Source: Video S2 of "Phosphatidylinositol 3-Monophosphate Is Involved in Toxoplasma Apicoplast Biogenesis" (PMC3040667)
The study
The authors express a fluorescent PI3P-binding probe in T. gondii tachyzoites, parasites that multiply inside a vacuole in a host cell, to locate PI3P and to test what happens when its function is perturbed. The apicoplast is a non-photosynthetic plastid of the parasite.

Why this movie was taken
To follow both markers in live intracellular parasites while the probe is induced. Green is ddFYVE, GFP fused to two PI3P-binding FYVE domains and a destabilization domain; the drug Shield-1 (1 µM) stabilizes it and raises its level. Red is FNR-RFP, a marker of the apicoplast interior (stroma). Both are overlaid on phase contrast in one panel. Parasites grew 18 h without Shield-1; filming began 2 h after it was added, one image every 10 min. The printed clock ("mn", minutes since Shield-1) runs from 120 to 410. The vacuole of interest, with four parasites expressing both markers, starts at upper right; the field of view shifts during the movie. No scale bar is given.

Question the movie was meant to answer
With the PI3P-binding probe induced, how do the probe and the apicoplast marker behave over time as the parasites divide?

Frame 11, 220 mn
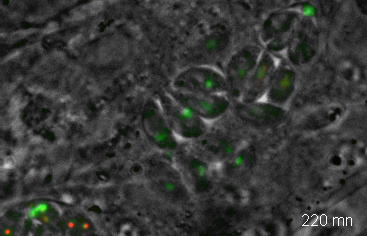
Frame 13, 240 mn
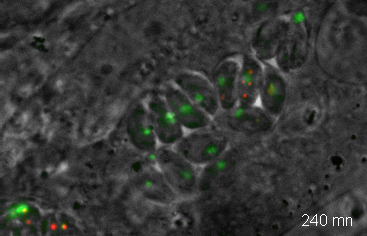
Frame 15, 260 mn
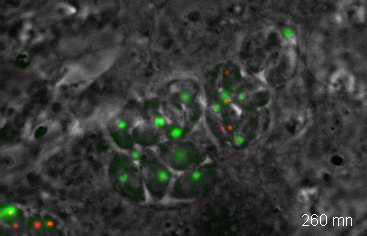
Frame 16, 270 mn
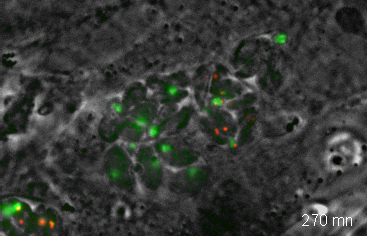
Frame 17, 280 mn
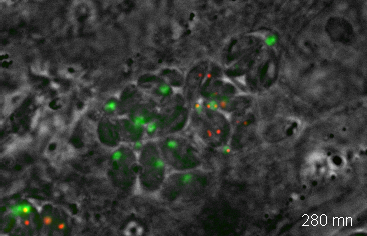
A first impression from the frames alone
Each plastid may split three ways: two ends go to the daughters and a middle part stays on the mother's PI3P compartment. Seen: at 240 mn the second parasite has FNR-RFP spots in a row, one toward each end of the cell and two against the central probe patch. By 270-280 mn the vacuole has about ten bodies, some in pairs away from the probe and the rest on probe foci. Later there are about four on the probe and six or seven outside, close to the twelve expected if four plastids each gave two daughter shares and one remainder. Known: dividing plastids are normally cut once, with both ends tied to centrosomes. Inference: the ends are pulled out while the middle is held by, or slow to clear from, PI3P-rich membranes, so the plastid breaks on both sides of the anchor. This differs from random fragmentation because it predicts a fixed geometry and count.

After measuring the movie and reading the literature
Dividing plastids leave a piece behind
In one vacuole of four dividing parasites with the PI3P probe switched on, plastid label ended up in seven daughter spots plus about five leftover spots on the mothers' PI3P-rich compartments, which were then discarded; the paper already reports the leftovers, and a fixed three-way cut is not shown.

A Toxoplasma tachyzoite has one plastid. Normally it stretches into a V with both ends tied to the centrosomes and is cut to give each daughter one piece. The first reader proposed that, with the PI3P probe raised, it is cut on both sides of a middle part held by the mother's PI3P compartment.

Some tests this needs cannot be run here: ten-minute frames do not show the cuts, no bud, centrosome, membrane or DNA marker was filmed, and no control movie exists.

The picture itself is real, in one vacuole of four mothers. At 240 mn the second mother has four separate red spots: two on the probe, one at its edge, one well below. At 230 mn two of four mothers show one body on the probe with one on either side, some out of focus. At 250-280 mn I read seven outer bodies and five on mother probe foci. The total of twelve is fully stable to detection settings only at 280 mn; at 250-270 mn it ranges from 9 to 12. The probe-bound bodies then join the residual body, and about seven remain outside. Remnants carry roughly 42-50% of spot signal. Overlap with the probe exceeds chance in five of seven frames tested, but not at 250 or 310 mn.

In a second vacuole, two of four cells have two outer spots plus one on the probe, one has none visible on the probe, and one is unresolved. In one, a faint bridge joins one arm to the probe-bound mass. The other movies cannot test this: S3 is the same acquisition and S1 has no plastid label.

The fixed rule fails. Remnants per mother are 1, 2, 1, 1, and five at random would cover all four mothers 23% of the time. The cause is also open: a small red dot lies at the residual body in both control vacuoles I examined, the non-binding probe and the mock treatment. Some leftover may therefore be normal, with the raised probe making it larger at most.

The paper already reports the core. Its Fig. 2B shows this parasite and says part of the FNR label stayed with the probe; the video legend counts seven daughter spots, one lost, and additional spots on the probe. Residual-body plastids are also known after ATG18 knockdown and MyoF loss. What is left as new is small: remnants per mother, their rough share, and the two-sided arrangement in two of four mothers. A variable remainder at the base is the best account (0.7); a regular two-sided break is possible but unproven (0.22).

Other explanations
1. A small stromal leftover is normal and does not need a raised probe (about 0.45 for its existence; compatible with the best account). For: a tiny red dot lies at the residual body in 2 of 2 control vacuoles examined, the ddFYVEm 18 h panel of Fig. 2A and the mock panel of Fig. 3A, 20 min Shield-1; the 60-min panel of Fig. 2A has one too. Against a full explanation: those dots look tiny beside the plastids, whereas here remnants hold 42-50% of spot signal. If right, the probe enlarges the leftover rather than creating it.

2. Variable fragmentation or missegregation without fixed geometry (about 0.25). For: P2 has two bound bodies, one cell none, one daughter lost its label. Against: outer bodies are 7 of 8 expected, and 2 mothers show bound material between two outer bodies.

3. Bound bodies are FNR in vesicles or arrested import, not plastid pieces (about 0.15 for some). For: EM shows vesicles accumulating, and the authors doubt they come from plastid disruption. Against: those vesicles carry peripheral membrane proteins while FNR is stromal; apicoplast DNA is in residual bodies at 18 h. Under LY294002 a whole apicoplast was discarded there (Fig. S7), but that is a different treatment.

4. One continuous winding plastid (under 0.1 for P2 at 240 mn). Long gaps fall to a flat floor; a thinner bridge cannot be excluded.

5. Chance overlap or bleed-through (overlap 0.1 for single bodies such as blurred P3; bleed-through under 0.02). Overlap exceeds chance in 5 of 7 frames tested, not in frames 14 and 20.

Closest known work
PMC3040667 (source, opened): nearest. Same cells, same retained FNR, same seven-plus-extra count. Left as new: remnants per mother (1, 2, 1, 1), a rough share, bound red between two outer bodies in 2 of 4 mothers.

PMC10653800 (opened, passages): loss of MyoF disrupts centrosome association; apicoplast goes to one daughter or to the residual body. Same destination, different failure.

PMC5666157 (opened, passages): knockdown of TgATG18, a 3'-phosphoinositide effector; apicoplast lost or in the residual body. Same pathway and endpoint, no live three-part division in those passages.

PMC13639030 (opened, passages): APP1 loss mispartitions apicoplasts but the number of foci is as expected, unlike the extra bodies here.

PMC2924399 (opened, passages): MORN1 knockout blocks apicoplast fission, the opposite.

PMC9624415 (opened, passages): VPS15, lower PI3P and apicoplast loss.

PMC8113025 (opened, passages): apicoplast nucleoids. PMC8406264 (review, opened, passages). PMC13639046 (opened, no match for the terms). No such split seen in any of these.

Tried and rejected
First spot count failed on a zero noise estimate; redone and repeated over 16 settings, where 12 bodies is stable only at frame 17.
Automatic bound/outer labels put the frame-17 body at (216,93) on the probe because a new daughter green patch lies there; reassigned by eye, so 5+7 depends on judgement.
Bleed-through and saturation rejected.
Chance-overlap test: above chance in 5 of 7 frames, not in frames 14 and 20.
'One remnant per mother' rejected: 1, 2, 1, 1, and 23% by chance.
Tracking outer bodies to mothers across frames 13-14 not achieved.
Control stills (ddFYVEm, mock) each show a small red dot at the residual body, against dependence on the raised probe.

